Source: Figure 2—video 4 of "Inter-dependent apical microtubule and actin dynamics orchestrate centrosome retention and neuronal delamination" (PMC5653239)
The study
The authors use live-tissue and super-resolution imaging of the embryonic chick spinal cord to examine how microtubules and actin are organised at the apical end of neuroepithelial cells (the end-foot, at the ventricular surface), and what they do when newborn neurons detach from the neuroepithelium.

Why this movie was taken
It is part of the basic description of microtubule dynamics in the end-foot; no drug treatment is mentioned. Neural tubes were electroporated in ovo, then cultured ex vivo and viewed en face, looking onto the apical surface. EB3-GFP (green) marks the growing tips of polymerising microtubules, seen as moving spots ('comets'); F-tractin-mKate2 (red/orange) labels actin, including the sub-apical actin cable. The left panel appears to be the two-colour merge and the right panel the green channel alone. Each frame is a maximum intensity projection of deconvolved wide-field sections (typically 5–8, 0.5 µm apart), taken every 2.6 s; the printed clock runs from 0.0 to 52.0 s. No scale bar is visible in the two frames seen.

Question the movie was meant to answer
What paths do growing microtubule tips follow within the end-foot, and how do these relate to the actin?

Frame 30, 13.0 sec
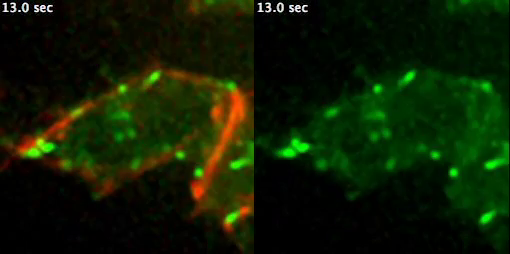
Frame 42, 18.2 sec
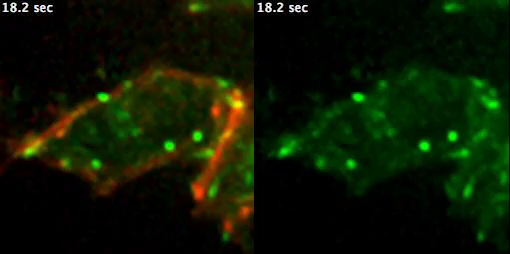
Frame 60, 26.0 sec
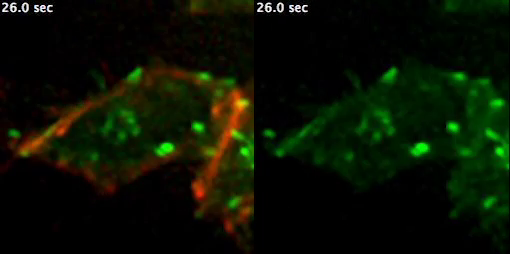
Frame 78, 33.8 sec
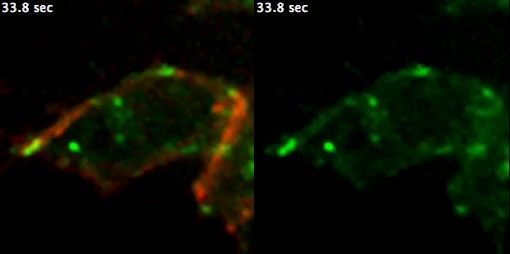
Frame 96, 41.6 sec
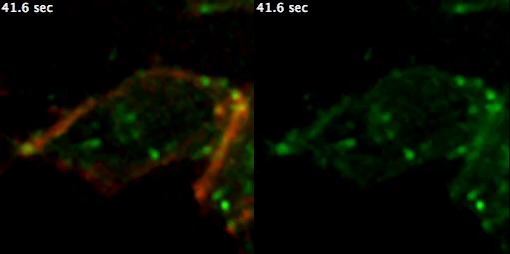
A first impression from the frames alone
Successive microtubule tips reuse one corridor to the shared border, partly outside the visible lower actin line. Seen: a comet runs to the shared border at 13.0-18.2 s, a streak follows a nearby course at 28.6-33.8 s, and an elongated comet first seen just outside the lower F-tractin line at 39.0 s advances at 41.6 s, reaches the border at 44.2 s and shifts up it by 46.8 s. The first and third run outside the thin actin line but within the EB3 haze. The notes describe these separately and do not note the reuse. Inference: new growth may follow existing microtubules or a bundle, or space may be limited by an organelle or by cell shape at that depth. The lower cell face may slope outward below the cable, so this could be a second, deeper boundary route.

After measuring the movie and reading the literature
A few microtubule tips leave the actin line
In one cell, three of four growing microtubule tips followed at its lower right went clearly past the visible actin belt, probably in a slightly deeper part of the cell, and there is no good evidence that they reuse one track.

What is missing comes first. The movie is a projection without membrane or lattice label, so neither depth nor a shared microtubule can be tested. Path reuse could be tested, and it came out no better than chance.

Microtubules grow from the centre of a neuroepithelial end-foot, and many tips then follow its actin belt. The reader saw three tips at the lower right take one corridor to the border with the neighbour, partly outside the visible belt.

In this one cell I followed four tips. The first crosses a small wedge between the actin line and the shared border. The second stays near the line and fades before the border. The third reaches the border, but its links are uncertain. The fourth, not listed by the reader, enters the wedge late. Three of four lie clearly outside the line, by about 0.3-0.45 um, at one measured point each. Misaligned channels do not explain this, since offsets are near zero on three other edges, and control boxes held no spots. Yet outside detections are as frequent on two upper edges, partly because of faint spots and poorly fitting reference lines, so the lower right is not shown to be special.

Across the width of the haze the four paths are no tighter than a uniform spread (p 0.09-0.36). The best three, corrected for choosing them, give 0.07-0.52. A faint second actin line under the corridor also failed.

The wedge is labelled cytoplasm: its EB3 haze stays level to the border, while it falls away beyond other edges. I infer a part of the cell just below the belt, at about 60%. One other cell supports this. In Fig 2-video 2, where no labelled neighbour lies on that side, tips also run outside the line and one moves out at a corner. That side has a shoulder of EB3 haze that another side lacks. Against it, the cell outlined in Fig 1F and its z stack narrows below the belt, and haze alone cannot exclude the neighbour, which I put at 20%.

The source figure marks two other tracks from this movie; the passages read do not mention these. It does report microtubules basal to the belt. The same group later showed tips moving into lateral protrusions below the junctions (PMC8995095), which makes this at most a small new case of a known kind. The reader's deeper face is plausible; a reused corridor is not shown. Resolved z sections with membrane and lattice labels would decide.

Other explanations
1) Tips or cytoplasm of the labelled neighbour across the border (about 20%). For: wedge green is level with the neighbour side, and the link of C is ambiguous. Against: A, B and D start beside the main cell's lower line and move toward the border; outside tips also occur in a cell with no labelled neighbour on that side.
2) One pre-existing microtubule or bundle guiding successive tips (about 10%). For: A, C, D lie within about 2 px at x=191. Against: spread of 9 px over four tracks at x=185, B differs, speeds range 4-18 um/min, corrected p=0.07-0.52.
3) Ordinary rim tips where the line is faint and bends away (about 9%). For: B and the starts of A and D lie within 4 px of the single-frame ridge, and Fig 2F itself shows distances up to about 0.39 um. Against: A and D later, and C, lie 11-14 px out.
4) Channel shift, drift or noise (about 1%): offsets near 0 on three other edges, empty control boxes.
5) A second actin ridge guiding them: red p=0.30, 6 of 12 comet-free tps; not supported.

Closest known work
PMC8995095 (J Cell Sci 2022; opened; its figures were not viewed). Same: chick spinal cord end-feet, EB3 tips and F-tractin; tips move from base to tip in most lateral protrusions that emerge below the adherens junctions. Differs: has membrane labels and z stacks; the passages read do not describe successive tips sharing a path. Left as new: only that such tips can be seen in this 2017 movie, if the inference is right.
PMC5653239 (source; opened): same movie, rim alignment and basal microtubules; no outside-belt tips in the passages read.
PMC7394546 (abstract only, a check, not opened): Kinesin-2 guides growing plus ends in fly neurons; relevant to the guidance rival only.

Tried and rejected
Second faint actin ridge: suggested by an average, failed per time point. Tight shared lane: uncorrected p=0.019 for a chosen three, corrected 0.07-0.52. Offsets from 5-frame averaged red overstated the starts of A, B and D. Fig 4-video 1 as a repeat: too crowded. A spot near (169,146) is found at or near that place at almost every time point; a fixed spot cannot be told from passing tips at 2.6 s sampling, so no conclusion. In Fig 2-video 2 most of the 29 of 162 outside detections on the bottom edge sit at the cell tip, where the straight reference fails, and were not counted.

